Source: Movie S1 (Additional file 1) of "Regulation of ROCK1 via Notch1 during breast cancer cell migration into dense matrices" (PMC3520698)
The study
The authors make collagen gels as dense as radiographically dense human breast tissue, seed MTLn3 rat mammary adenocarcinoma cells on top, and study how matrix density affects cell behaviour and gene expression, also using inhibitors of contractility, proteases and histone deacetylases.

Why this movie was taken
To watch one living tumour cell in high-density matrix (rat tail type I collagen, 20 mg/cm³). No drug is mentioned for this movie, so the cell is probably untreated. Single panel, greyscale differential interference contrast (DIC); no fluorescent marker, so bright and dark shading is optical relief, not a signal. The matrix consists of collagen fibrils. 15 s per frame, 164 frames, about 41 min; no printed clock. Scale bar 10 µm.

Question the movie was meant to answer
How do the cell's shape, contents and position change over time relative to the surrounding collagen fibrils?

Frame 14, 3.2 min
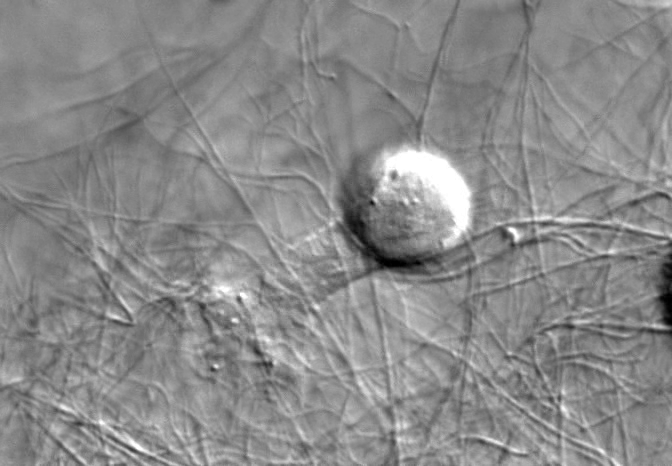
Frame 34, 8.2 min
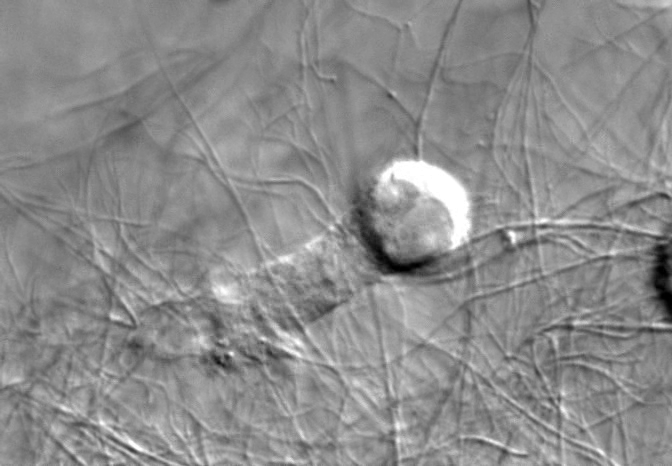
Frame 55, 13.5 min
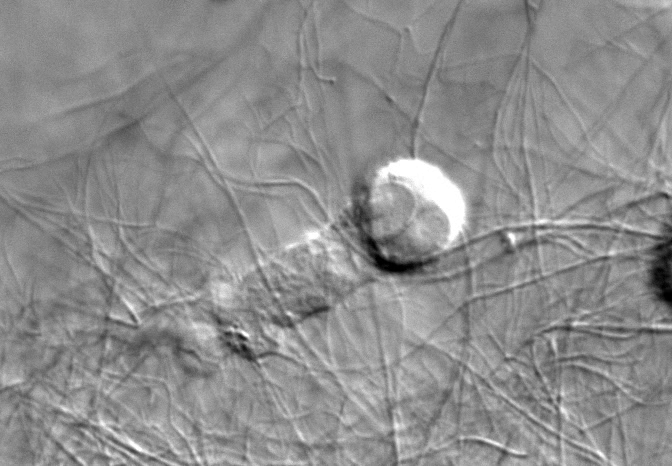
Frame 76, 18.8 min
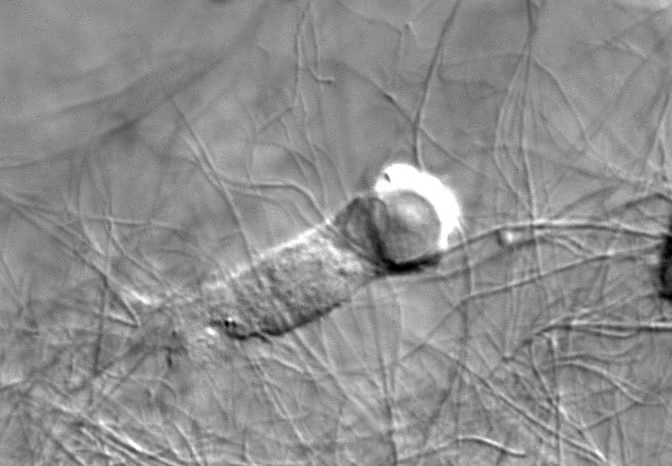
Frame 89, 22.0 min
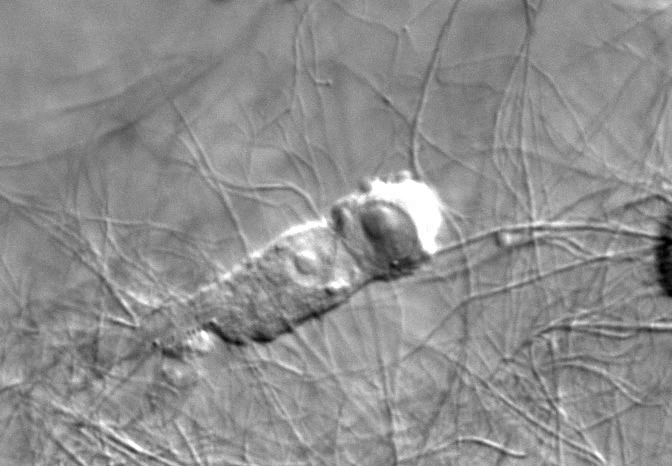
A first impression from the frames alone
The presumed nucleus is already two-lobed in a nearly spherical body, about 6 min before it enters the constriction. Seen: by 9-10 min the round body holds two smooth compartments with curved borders that meet at a cleft. The front one becomes larger and sharper by 13.5 min, and only at 15-16 min does it slide into the neck. If this is one nucleus, the pore did not create the hourglass. The lobing came first, and the smaller lobe then led the way. Established: nuclei usually deform as they are pushed or pulled into a pore. Inference: the cell may pre-shape its nucleus, for example with a perinuclear actomyosin band, a centrosome-side indentation, or a fibril pressing from above or below, so that a small leading lobe can probe the opening. A nucleus beside a vacuole, or a binucleate cell, would look similar. A focus shift could reveal a lobe that was already there.

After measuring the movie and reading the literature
Two-lobed nucleus seen before cell squeezes through
In the one breast cancer cell filmed crossing dense collagen, two smooth compartments, probably lobes of one folded nucleus, are visible in the rounded rear body about 5 to 7 minutes before the front one slides into the gap, but when and why the lobes arose is untested.

The tests that would settle this, chromatin, lamin and actin labels in 3D and more cells, cannot be run here. There is one cell and one passage; the paper's only other movie is an identical copy.

A breast cancer cell pushes a protrusion into dense collagen, streams cytoplasm after it, and leaves a tall round body holding the nucleus behind. Was that nucleus two-lobed before it met the gap?

The two compartments are real. By eye the rear one emerges at frames 18-24 and the front one at 26-34. Traced borders of both beat random cytoplasmic contours in 17 of 23 frames at 38-60, and in none of 26 earlier ones. The tracer is only moderately sensitive, so early absence proves little. The front compartment bulges into the neck at frames 62-66: a lead of roughly 5-7 minutes. Fibres stay sharp, the field is steady and no frames repeat.

Two details change. The front compartment sharpens but does not grow (22.2 µm², flat), and it is not clearly the smaller one. And the neck was not empty: cytoplasm was already flowing through, so the nucleus may have been under pull or pressure.

Is it one nucleus? Probably. Beyond the neck a single outline encloses a straight septum with a nucleolus-like body on each side. The septum stands above control in 8 of 8 frames from 94 to 108 and moves with the nucleus; by eye it is gone by about frame 134. That is how a fold behaves. Against this, the septum runs to within about 1-2 µm of the lower border, the first cleft could not be followed through the neck, and an oval body still adjoins the nucleus at the end. Two nuclei, or a nucleus beside a vacuole, remain possible.

Does the cell pre-shape its nucleus? Nothing here shows it. Once traceable, the compartments do not change much; they may simply have been uncovered, though the texture measure supports this only weakly. The fold could predate the movie. No fibril was seen lying along the cleft. "The pore did not create the hourglass" holds only in the narrow sense that both compartments were visible before either crossed.

The paper shows this cell in Figure 2C as a rounded, tall nucleus later squeezed past fibrils; the passages found mention no lobes. The nearest result opened is PMC9376816, clefts with rounded lobes around single collagen fibres; lobed nuclei without a pore are common in another breast cancer line (PMC11647624). What is left as new is an untested order of events in one cell.

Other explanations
A. Two nuclei, or nucleus plus vacuole/organelle-free compartment: about 28%. For: the front contour closes almost completely, and an oval persists at f136-162; the septum nearly spans the nucleus. Against: shared outline at f96-108. Needs a chromatin label; cannot be run.
B. One nucleus whose cleft was newly made in the round body before entry (contractile band, centrosome side, fibril): about 12%. For: no cleft is seen before about f26. Against: visibility is poor then; the fibril meeting the top of the body runs, after release, to the lower right and not along the cleft. A fibril above or below is not excluded. Needs actin/collagen in 3D; cannot be run.
C. The lobing itself results from the pull or pressure of passage already under way: about 3% as sole cause, not separable from the others. Cytoplasm was filling the neck well before the nucleus, visible by eye in the given frames from about 3-5 min, so "before anything has entered the neck" is wrong for the cell.
D. Focus or display artefact alone: about 2%. Fibres stay sharp and both borders are traced in 17 of 23 frames.

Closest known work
Nearest opened: PMC9376816 (passages): transient deep invaginations separated by round lobes around microposts (including MDA-MB-231) and single collagen fibres (fibroblasts in 3D gel). Same: transient cleft, rounded lobes, overall shape kept. Differs: labelled nucleus, obstacle seen in the cleft. Left as new: in one unlabelled cell, the two-lobed look is visible minutes before entry with no fibre seen in the cleft.
PMC6627020 (opened, passages): proposed cycle of local nuclear prolapse, gliding, then rounding. Same: leading bulge and recovery. Differs: attributed to the constraint; no pre-entry lobing in the passages read.
PMC11647624 (opened, passages): about 80% of MDA-MB-231 nuclei dysmorphic, about 20% lobulated, vimentin at the concavity. Same: lobing needs no pore. Differs: stained cells outside a constriction; not MTLn3.
PMC12867410 (opened, one passage): hourglass shape explained by the constriction.
Abstract only: PMC10309577, PMC4796365, PMC7552489.

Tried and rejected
Circle scoring: did not separate lobes from cytoplasm, discarded. Repeated frames, drift, focus jump: rejected. Fibril along the cleft: not seen, not excluded out of plane. Septum as a fixed collagen fibre: rejected, it moves 23 px over f94-108. Cleft tracked through the neck: lost at about f66-88. Front lobe growth: not supported. Septum clearly stopping short of the border: weakened by a check. Automatic septum tracking after f112: failed.

